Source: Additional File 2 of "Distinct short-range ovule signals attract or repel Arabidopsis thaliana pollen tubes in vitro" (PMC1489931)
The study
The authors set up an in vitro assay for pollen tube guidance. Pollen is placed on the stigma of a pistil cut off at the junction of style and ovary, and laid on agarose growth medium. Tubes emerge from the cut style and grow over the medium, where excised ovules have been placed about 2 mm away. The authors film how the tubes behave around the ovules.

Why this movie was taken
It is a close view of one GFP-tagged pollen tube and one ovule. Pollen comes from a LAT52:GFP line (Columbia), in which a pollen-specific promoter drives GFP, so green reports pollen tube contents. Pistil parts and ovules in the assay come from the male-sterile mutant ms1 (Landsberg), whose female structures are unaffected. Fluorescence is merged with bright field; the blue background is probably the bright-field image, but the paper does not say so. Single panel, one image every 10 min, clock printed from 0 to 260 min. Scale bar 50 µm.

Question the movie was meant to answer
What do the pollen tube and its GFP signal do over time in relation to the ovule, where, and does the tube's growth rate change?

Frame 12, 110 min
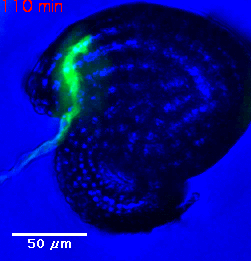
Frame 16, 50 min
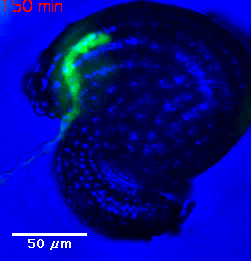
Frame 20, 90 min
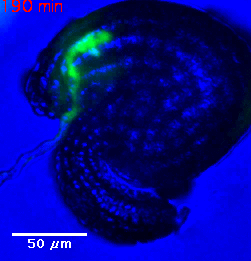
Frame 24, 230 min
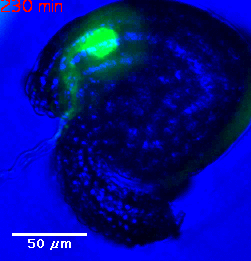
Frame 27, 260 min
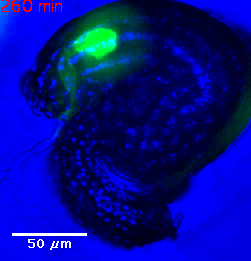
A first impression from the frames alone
A stalled tube resumes growth from its flank and curls into a loop before discharge. Seen: the tube front gains almost nothing from 150 to 180 min. At 190 min a short lobe appears on its inner flank, it lengthens quickly by 200 min, and by 210 min it closes a loop around an unlabelled space about one cell wide. Established: pollen tubes normally extend from one apex, and in other Arabidopsis work tubes pause at the synergids, then speed up before bursting. Inference: the growth site moved to the flank, or the tube made a hairpin out of the focal plane and only its returning part came into view. The loop could also be a tube growing around a synergid or a neighbouring cell. A true subapical branch at this stage would be less ordinary than a hairpin.

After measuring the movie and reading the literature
Stalled pollen tube regrows sideways, then bursts
In one of four tubes filmed entering ovules, the tube stopped advancing for about 50 minutes, a new finger appeared at its side about 12 µm behind the stalled tip and closed into a ring within about 30 minutes, and GFP then flooded the same area; whether the finger is a true side branch or the same tip coiling back unseen cannot be settled from this film.

What cannot be decided comes first: this is one plane, one cytoplasmic label and one image every 10 min, so no test available here shows whether the tube branched or coiled, or which ovule cell it met.

The event itself is real, in one tube. It advances inside the ovule until about 140 min, and its front then gains only about 2 µm to 200 min. At 190 min a lobe appears on the inner flank about 12 µm behind the front, where nothing was seen at 180. It is about 5 µm long at 190, about 15 µm at 200, and by 210 has met the old front as a ring. There was no refocus at that time and drift was removed. About 1 µm/min is faster than just before the stall but ordinary for this paper. The hole is only about 5 µm wide and not dark, so 'one cell wide' goes too far. At 230 min GFP floods an area that includes the whole ring.

Tube-like width, brightness and an advancing end make leakage unlikely. Between the two remaining readings I lean only slightly to re-growth from the flank (about 45%) over one tip doubling back (about 40%). For re-growth: the old end stays put, no blurred return is seen below the tube, and in File 3 a stalled, swollen tube puts out two arms while its old end remains. Against: the stalled tip widened and brightened at 140-170 min, as an overlying second pass would make it; the upper side was not tested; the junction is saturated; the lobe began beside an old knob left by earlier zigzags; and File 3's first arm sharpened at a refocus.

Across the four tubes scored, side outgrowth appears in 2, a closed loop in 1, and outgrowth followed by clear discharge in 1. File 4's tube turned at its tip and discharged without a branch; File 1 is too coarse. This supports no statement about wild-type tubes in general.

The paper reports slowing, delay, meandering and discharge, citing this movie, and shows File 3's arms in Fig 3f-h, but says nothing of renewed growth, loop or branch. The nearest paper opened, PMC9909283, has tubes coiling in lorelei ovules that fail to discharge them. What is left is one tube that looped after a stall and then still discharged. Pausing and resuming before bursting is probably known, from work I could not open. Sections every minute with a tube membrane marker would settle branch against coil.

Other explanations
(1) One apex that doubled back over or under the tube and emerged at the flank, i.e. a coil: about 40%. For: widening and brightening at 140-170 min; earlier zigzags; coiling in reception-defective ovules is published (PMC9909283). Against: needs two near-180° turns with about 12 µm of return hidden by a tube about 8 µm wide; distal signal falls or plateaus at 170-190 (sum 41.6k, 34.7k, 37.3k), although whole-frame intensity also dropped at 180 and makes this weak; no halo below the tube. (2) GFP leaking around a nucleus, cell or space before discharge: about 12%. For: surrounding haze rises 20 to 40 between 190 and 220, ring centre is not dark, ring lies inside the later blob. Against: a discrete advancing tip, intensity as high as the tube (214 against 192), stable ring at 210-220, then abrupt filling. (3) Focus, drift or display artefact for the lobe: under 2%. (4) A second tube: under 2%; only one is seen entering (a check and supplied sheets).

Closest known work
Nearest paper opened: PMC9909283 (passages). Same: tubes coil in the synergids before discharge, and tube discharge in wild-type ovules is filmed in a similar semi-in vivo assay. Differs: coils are in lorelei-4 ovules where discharge is prevented; the passages read describe no loop or flank outgrowth followed by discharge in wild type. PMC1489931 (source, opened in full): same pause and discharge, no re-growth described. PMC4412406 (passages): turan/evan tubes overgrow without rupture; wild type 1.5% of 1389 ovules, so overgrowth in wild type is rare but known; stained fixed material. PMC3836714 (passages): myb97/101/120 tubes overgrow in about 60%; a few in wild type. PMC10879309 (passages): cites coiling defects in feronia-type and interspecific crosses. Not opened: PMC11169409; Denninger 2014 (PMC4143946) unavailable. Recalled, untested: Ngo 2014 (pause, then faster growth before burst) and Huck 2003 (feronia). Left as possibly new: one tube in ovules unaffected by ms1 that looped after a stall and still discharged.

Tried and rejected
Refocus or drift as cause of the lobe: rejected. In File 3, however, a refocus between 140 and 150 min (sharpness 159 to 364) coincides with the first arm turning sharp, so its 140-150 'growth' is partly focus; its blur was already present at 140, and the second arm (from 160) has no refocus. Duplicates: none; the '50.00 µm' label is an annotation change. Halo of a hidden return: none on the lower side; upper side untested. Distal GFP sum as proxy for hidden growth: rises to 170, drops, plateaus; inconclusive because of saturation and frame-wide intensity change. Falling signal in the older tube (200k to 110k) fits forward movement of contents under every rival and decides nothing. Automatic lobe length at 210 min: failed. New-pixel map: new area at the old tip still at 160 min (36 px, the widening), essentially none at 170-180 near the tip, then 64 and 130 px at the flank at 190-200.

